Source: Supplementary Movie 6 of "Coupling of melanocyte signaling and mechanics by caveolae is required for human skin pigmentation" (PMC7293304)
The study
The authors deplete caveolin-1, a main constituent of caveolae (small cup-shaped invaginations of the plasma membrane), from primary normal human epidermal melanocytes by siRNA, and test signalling, cell shape, membrane resistance and pigment transfer.

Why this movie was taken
It is the control condition of a membrane bursting assay; a companion movie shows caveolin-1 siRNA. Melanocytes treated with non-targeting siRNA (siCtrl) were loaded with calcein-AM (green, cytoplasmic dye), then their medium was replaced by medium diluted with 90% water (30 mOsm hypo-osmotic shock) containing propidium iodide (red, a DNA dye that cannot cross an intact plasma membrane). Loss of green together with a red nucleus is scored as a ruptured cell. Single panel, both colours merged, widefield, 20x objective. Imaging started immediately after the medium change, one frame per minute for 10 min; the printed clock runs from 00:00 to 00:10. Scale bar 50 µm.

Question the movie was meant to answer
How do control melanocytes, and the integrity of their plasma membrane, respond to hypo-osmotic shock over 10 min?

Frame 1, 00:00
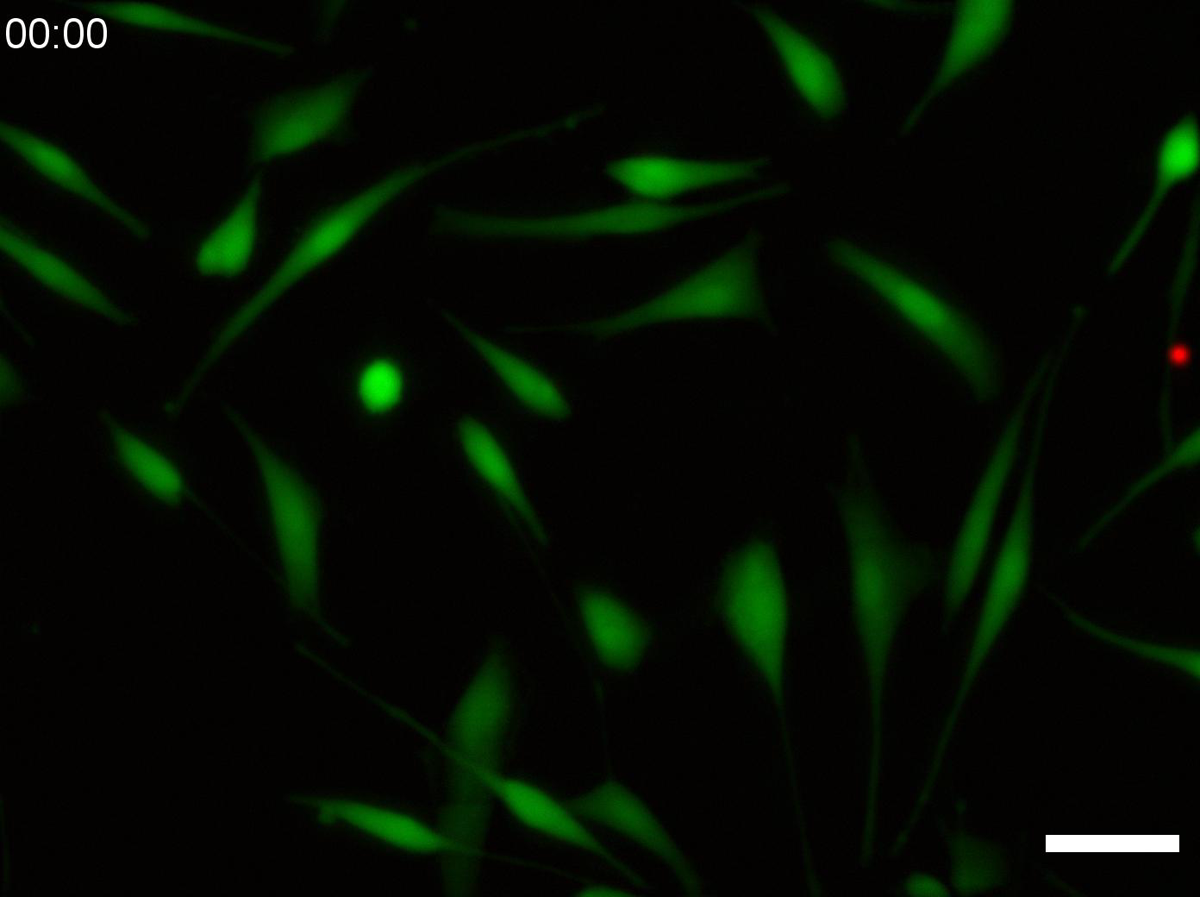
These are primary human epidermal melanocytes, pigment cells that in skin extend dendrites to pass melanin to keratinocytes. Their esterases have cleaved calcein-AM into a charged dye that stays inside only while the plasma membrane is sealed, whereas propidium iodide lights up a nucleus only once that barrier fails. The 30 mOsm medium, about a tenth of normal osmolarity, drives water inward. A lipid bilayer stretches only a few percent before tearing, so a swelling cell must draw on spare membrane, such as surface folds and caveolae, which are known from other cell types to flatten under tension, and must shed ions to limit its volume. These siCtrl cells should keep their caveolin-1, so they set the baseline for how well that buffering works.

At the start, nearly all cells are intact: they hold calcein out into thin dendrites and exclude propidium iodide. They remain spindle-shaped or bipolar, brightest through the thicker cell body, so swelling has not yet visibly reshaped them. One rounded cell also retains bright calcein, so it is sealed, though probably weakly attached. A single small propidium-positive nucleus, beside a thin calcein-filled process but with no calcein-filled body of its own, marks a cell already permeable, probably dead before the shock.

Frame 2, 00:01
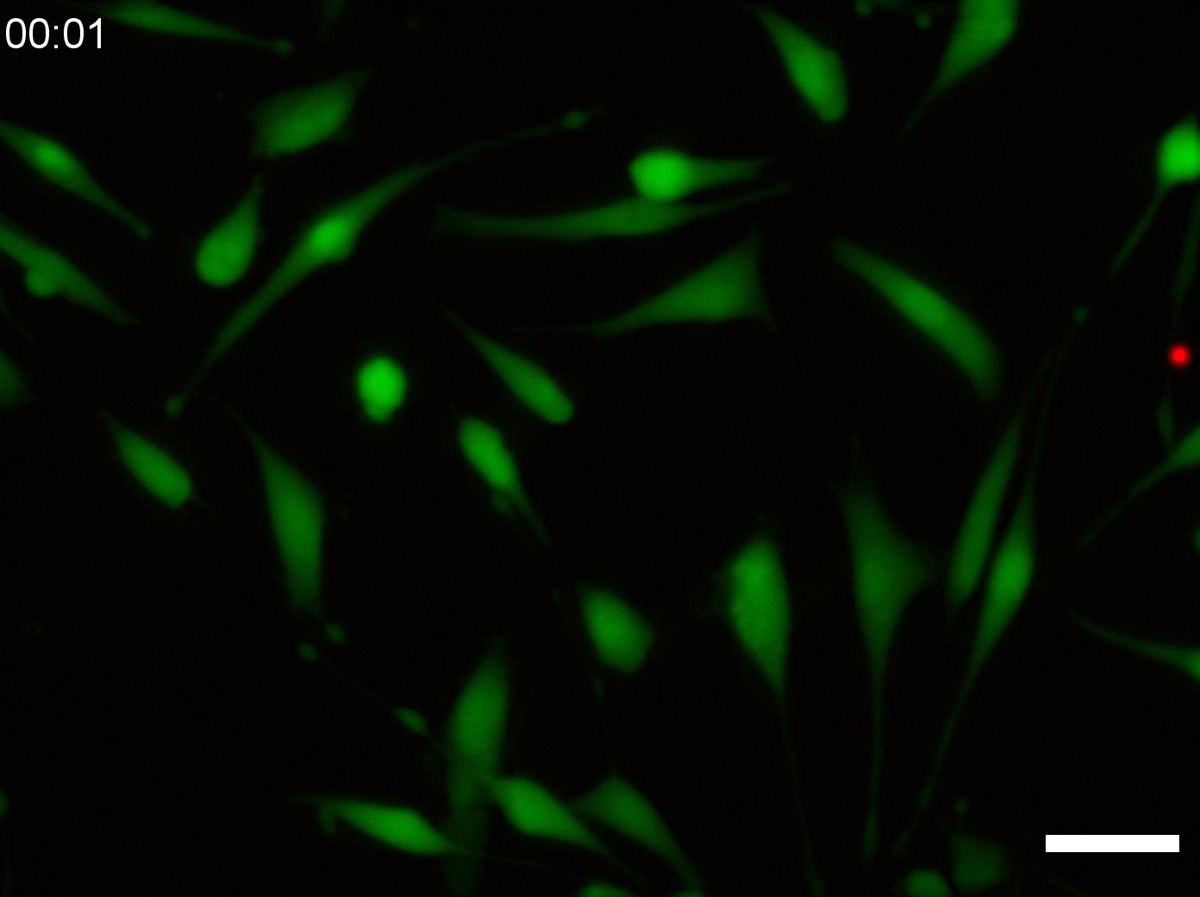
Water is now entering faster than the melanocytes can shed solute, and within a minute the swelling has become visible while the plasma membrane holds: no new nucleus takes up propidium iodide and no cell body empties of calcein. Several bodies round up at one end, most clearly the bipolar cell whose tapered end has become a near-sphere, and blunt lobes bulge from other cells, including the already rounded one. These lobes are probably blebs, where pressure lifts membrane off the actin cortex; they fill with calcein, so they are continuous with the cytoplasm and sealed.

Thin dendrites respond differently, gathering calcein into beads along their length and near their tips while the stretches between grow faint. Beading in swollen neurites is attributed to membrane tension overcoming cytoskeletal support, and the same probably applies here. The rounded cell widens from about 15 to 18 µm and dims at its centre, but its total calcein does not fall, so the dye is being diluted in a larger sealed volume rather than leaked or bleached. Folds and caveolae may be supplying membrane, but this movie cannot show them.

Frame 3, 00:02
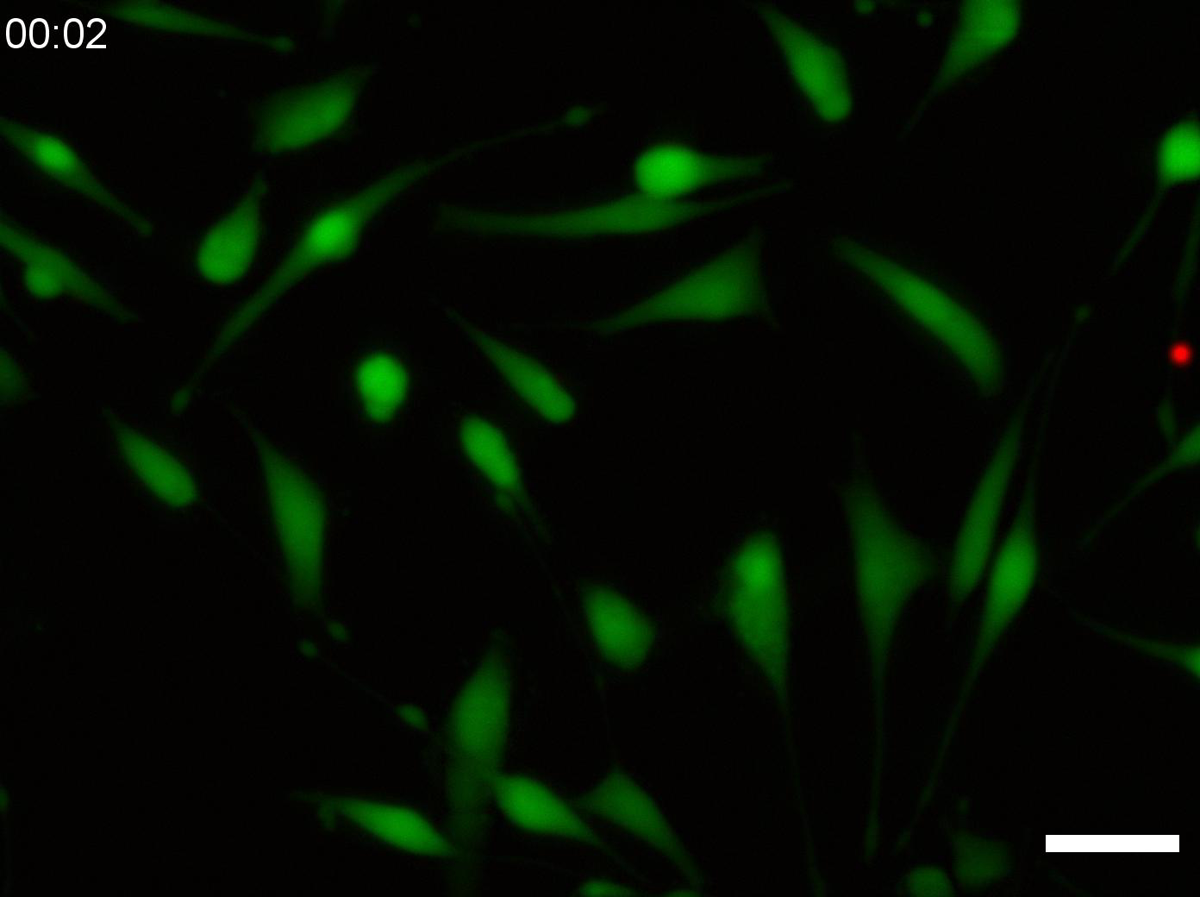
The melanocytes' widening has slowed after the first minute, but they are still filling, and their plasma membranes hold. Every calcein-filled body keeps its dye, and the only propidium-positive nucleus is the one permeable from the start.

The area the cells cover has stopped growing, yet calcein brightens over many cell bodies, so they are probably gaining height rather than width. Several spindle cells near the left edge and the paired spindle cells grow plumper around the nucleus, and in the broad cell near the centre a bright dome stands out at one end. The loosely attached round cell widens by about 1 µm, against more than 2 µm in the first minute, and its lower lobe stands out more clearly, still sealed. The dendritic beads persist without obvious growth or collapse.

Unchecked entry of water at 30 mOsm would enlarge a cell several-fold within minutes, so this slowing suggests that something is limiting it. Swelling-activated LRRC8 channels, which in vertebrate cells release chloride and organic solutes [PMC9399500], are a likely cause, with the cortex and adhesions restraining shape.

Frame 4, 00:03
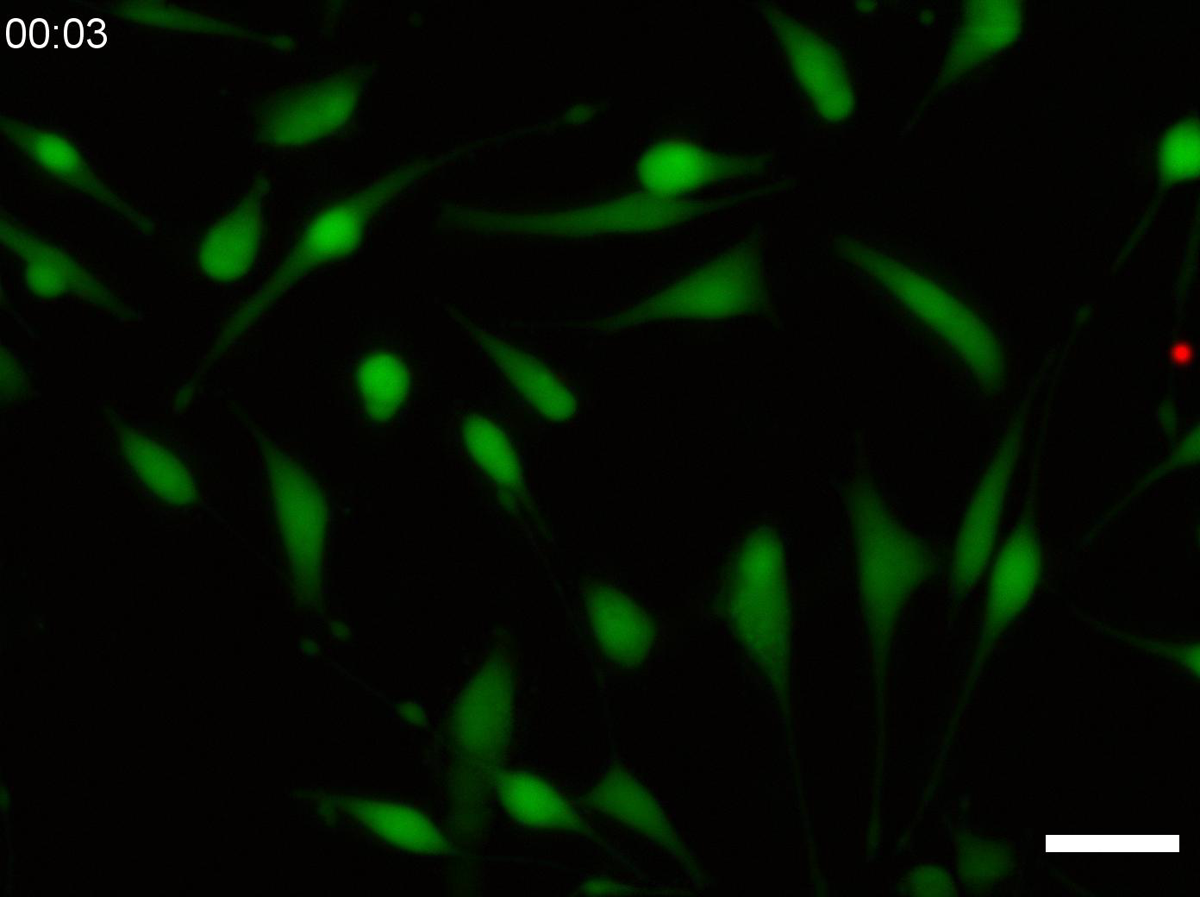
The melanocytes are changing shape under the osmotic load, and none has ruptured: every calcein-filled body keeps its dye, and propidium iodide still marks only the nucleus that was permeable from the start.

Most spindle cells become slightly rounder. Their bodies thicken while the tapering processes grow fainter, so the total area the cells cover begins to shrink although they show no sign of losing dye. Cytoplasm is probably being drawn from the processes into the body, which lets a cell enclose more volume with the membrane it already has. In the broad cell near the centre, the bright swollen dome dims and lengthens, as if its contents were starting to spread into the rest of the body. The loosely attached round cell widens a little and keeps its lower lobe.

The pale cell near the bottom broadens slightly while its trailing part, which lies beneath neighbours' processes, grows fainter. Its nucleus stays unstained, so dilution or cytoplasm shifting within a sealed cell is more likely than rupture. Rounding, membrane reserve and solute loss together may be keeping tension below the tearing point, although tension is not measured here.

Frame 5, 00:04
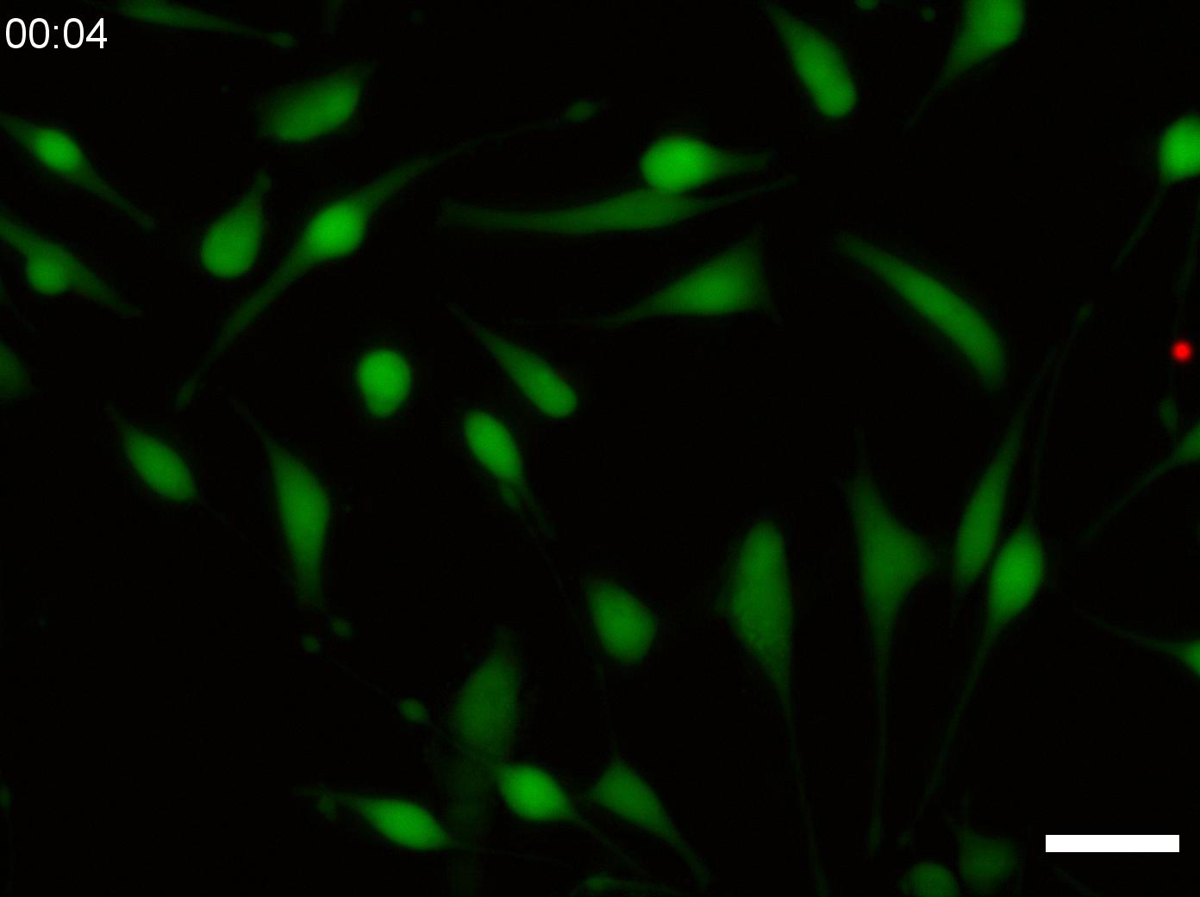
The melanocytes round up further while staying sealed: no cell body has emptied of calcein, and no second nucleus has taken up propidium iodide. Most spindle bodies are plumper and shorter, most clearly the bipolar cell beside the pale one, whose body has become compact while its long dendrite remains a thin thread with beads. In the broad cell near the centre, the swollen dome now blends into a wider, more even body, as if pressure that first bulged one region is spreading as the cortex yields.

The pale cell stands out. Its body widens again and its trailing part fades further, yet its neighbours stay bright, so bleaching alone is a poor explanation. Dilution is also insufficient: the same dye spread through a larger volume should keep its total signal, as it does in the round cell, whereas the visible part of the pale cell loses nearly a tenth in this minute. Calcein may be shifting into the part of the cell beyond the field, or leaking slowly through small or briefly open tears. Its nucleus still excludes detectable propidium iodide, so it cannot be scored as ruptured. The dendritic beads persist, showing that these thin processes also still hold dye.

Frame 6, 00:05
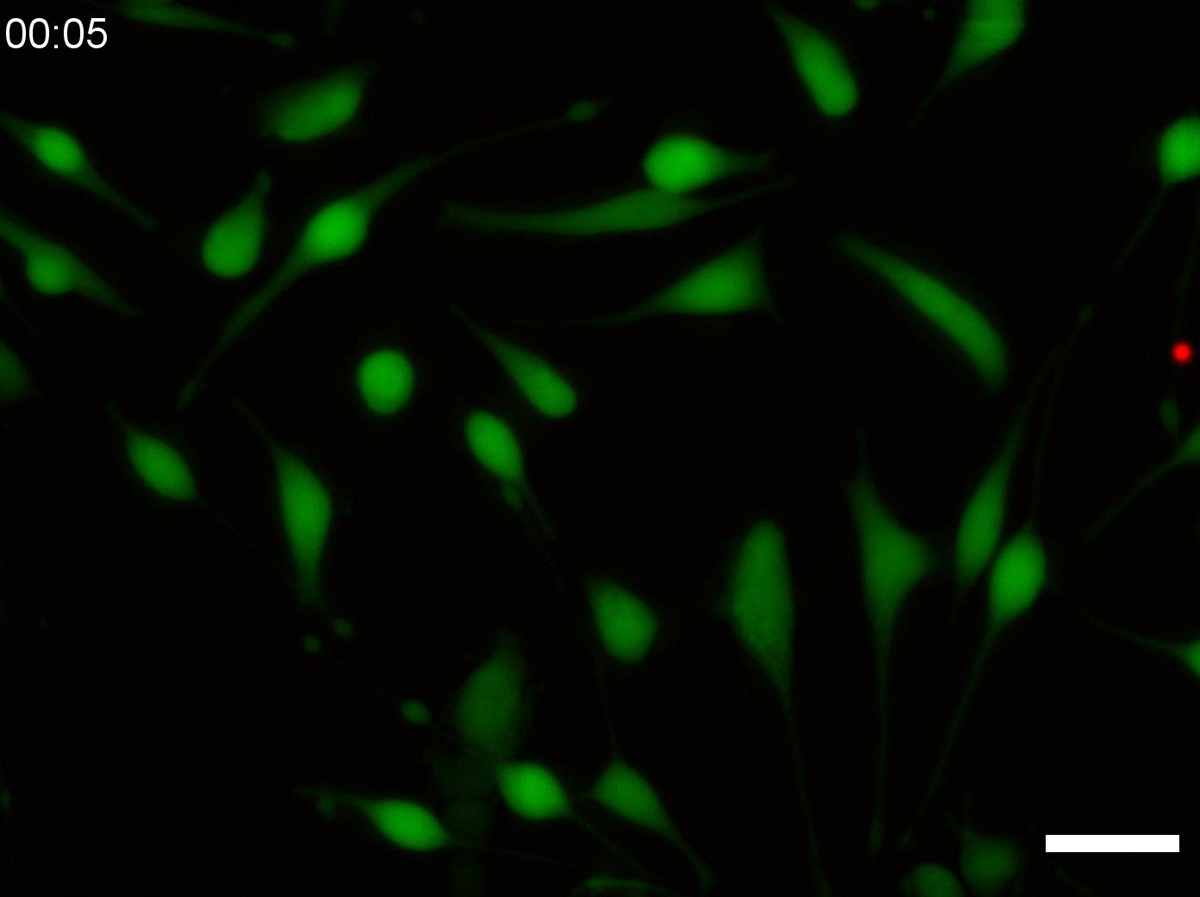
The melanocytes keep rounding up while staying sealed: every calcein-filled body keeps its dye, and propidium iodide still marks only the nucleus permeable from the start. Spindle and triangular cells shorten into lemon- or drop-shaped bodies with thinner processes. The loosely attached cell widens slightly, to about 20 µm, as its lower lobe merges into a nearly round outline. The curved spindle cell is the main exception, keeping its long, narrow shape.

Rounding matters because a sphere encloses the most volume for a given surface. Spindle cells can swell by rounding up, whereas a nearly spherical cell must unfold membrane or flatten caveolae, or else shed solute. The loosely attached cell has probably used most of its shape reserve, yet it holds.

The pale cell near the bottom broadens again, and its faint trailing part now looks divided into patches, perhaps swollen lobes or regions pressed apart where neighbours' processes cross it. Its body keeps calcein and its nucleus stays unstained, so slow leakage remains possible but rupture is not supported.

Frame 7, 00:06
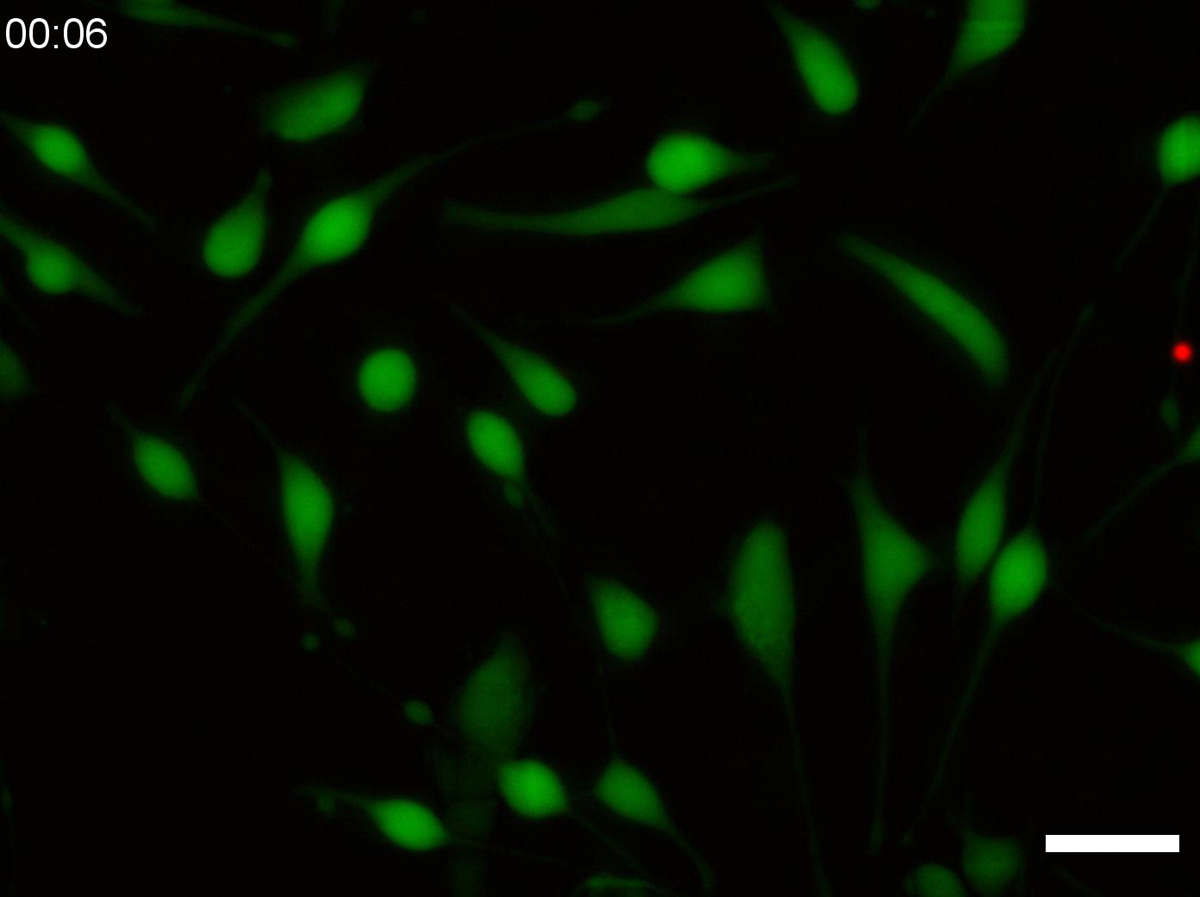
The melanocytes remain sealed but keep changing shape: every calcein-filled body keeps its dye, and no second nucleus takes up detectable propidium iodide. Most spindle and triangular cells round up as fast as in the previous minute, their bodies brightening as they thicken and their processes thinning. The paired spindle cells are now plump lemon shapes, the loosely attached cell is almost circular, and only a few, such as the curved spindle cell, keep their outline. The dendritic beads persist. The pale cell near the bottom widens and fades a little more, with its nucleus unstained, so its status is unresolved.

No cell visibly recovers its starting shape. In ordinary, milder hypotonic shocks, many cell types regain volume within minutes to tens of minutes by releasing potassium, chloride and organic solutes. At 30 mOsm full recovery is hardly possible, because large molecules and fixed charges inside the cell keep drawing in water even after much of the salt is lost. Solute release here probably only slows the swelling, so the membrane must stay under load. Six minutes without a new rupture therefore suggests sustained mechanical tolerance, not escape from the stress.

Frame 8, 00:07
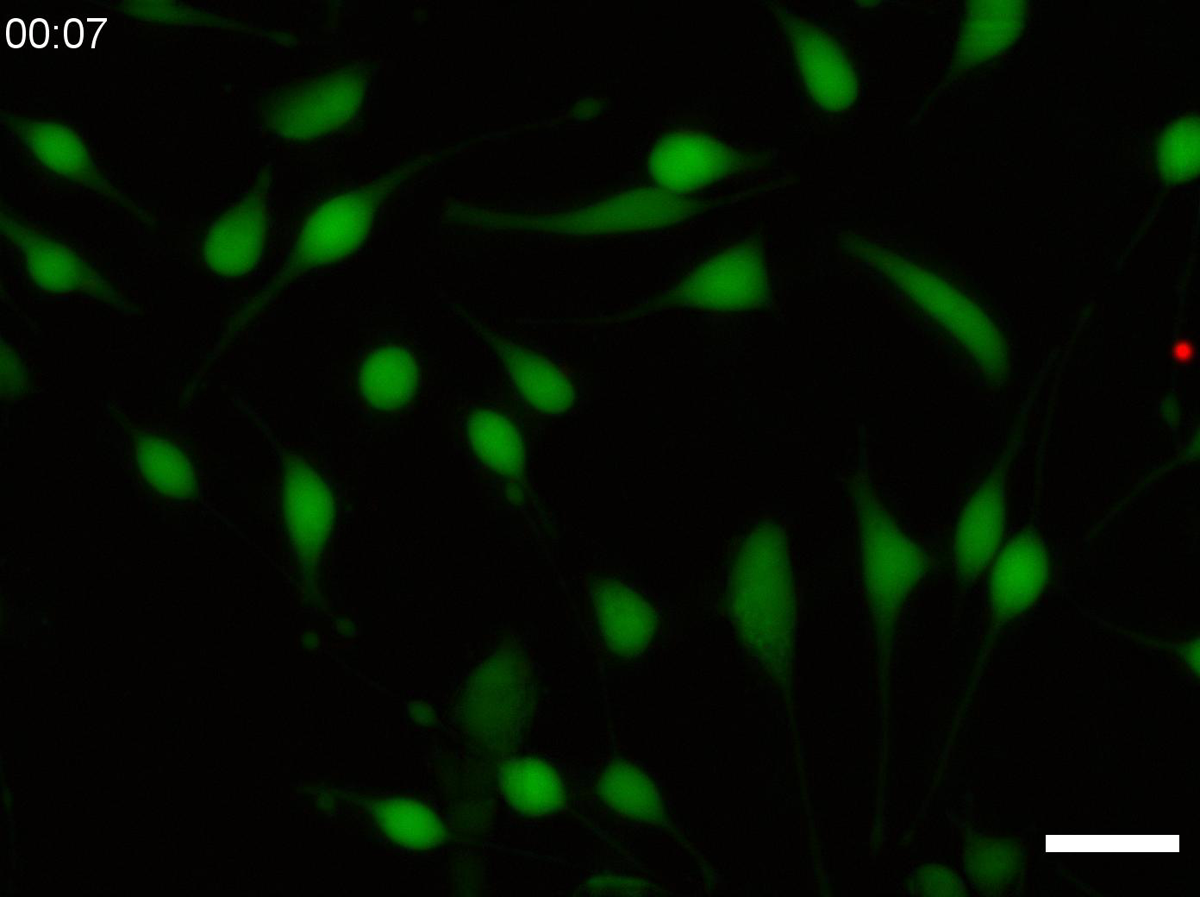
The melanocytes are still rounding up, a little more slowly, and all still hold: every calcein-filled body keeps its dye, and propidium iodide clearly marks only the nucleus permeable from the start. Triangular and spindle bodies become shorter and plumper, and the bipolar cell beside the pale one is now nearly round. The loosely attached cell widens only slightly, so its swelling is close to levelling off, with water entry nearly balanced by solute loss and by the resistance of membrane and cortex. The less rounded cells have not reached that limit.

Propidium iodide stays bound to DNA once inside, so each nucleus keeps a partial record of past leaks. Unstained nuclei after seven minutes therefore argue against large tears that opened and then resealed, though very small or brief ones could go undetected.

The pale cell widens and dims slightly more, its nucleus still unstained. Its visible calcein has fallen by about a fifth since 2 min, which dilution alone does not explain; slow loss, or movement of dye into the part outside the field, remains possible.

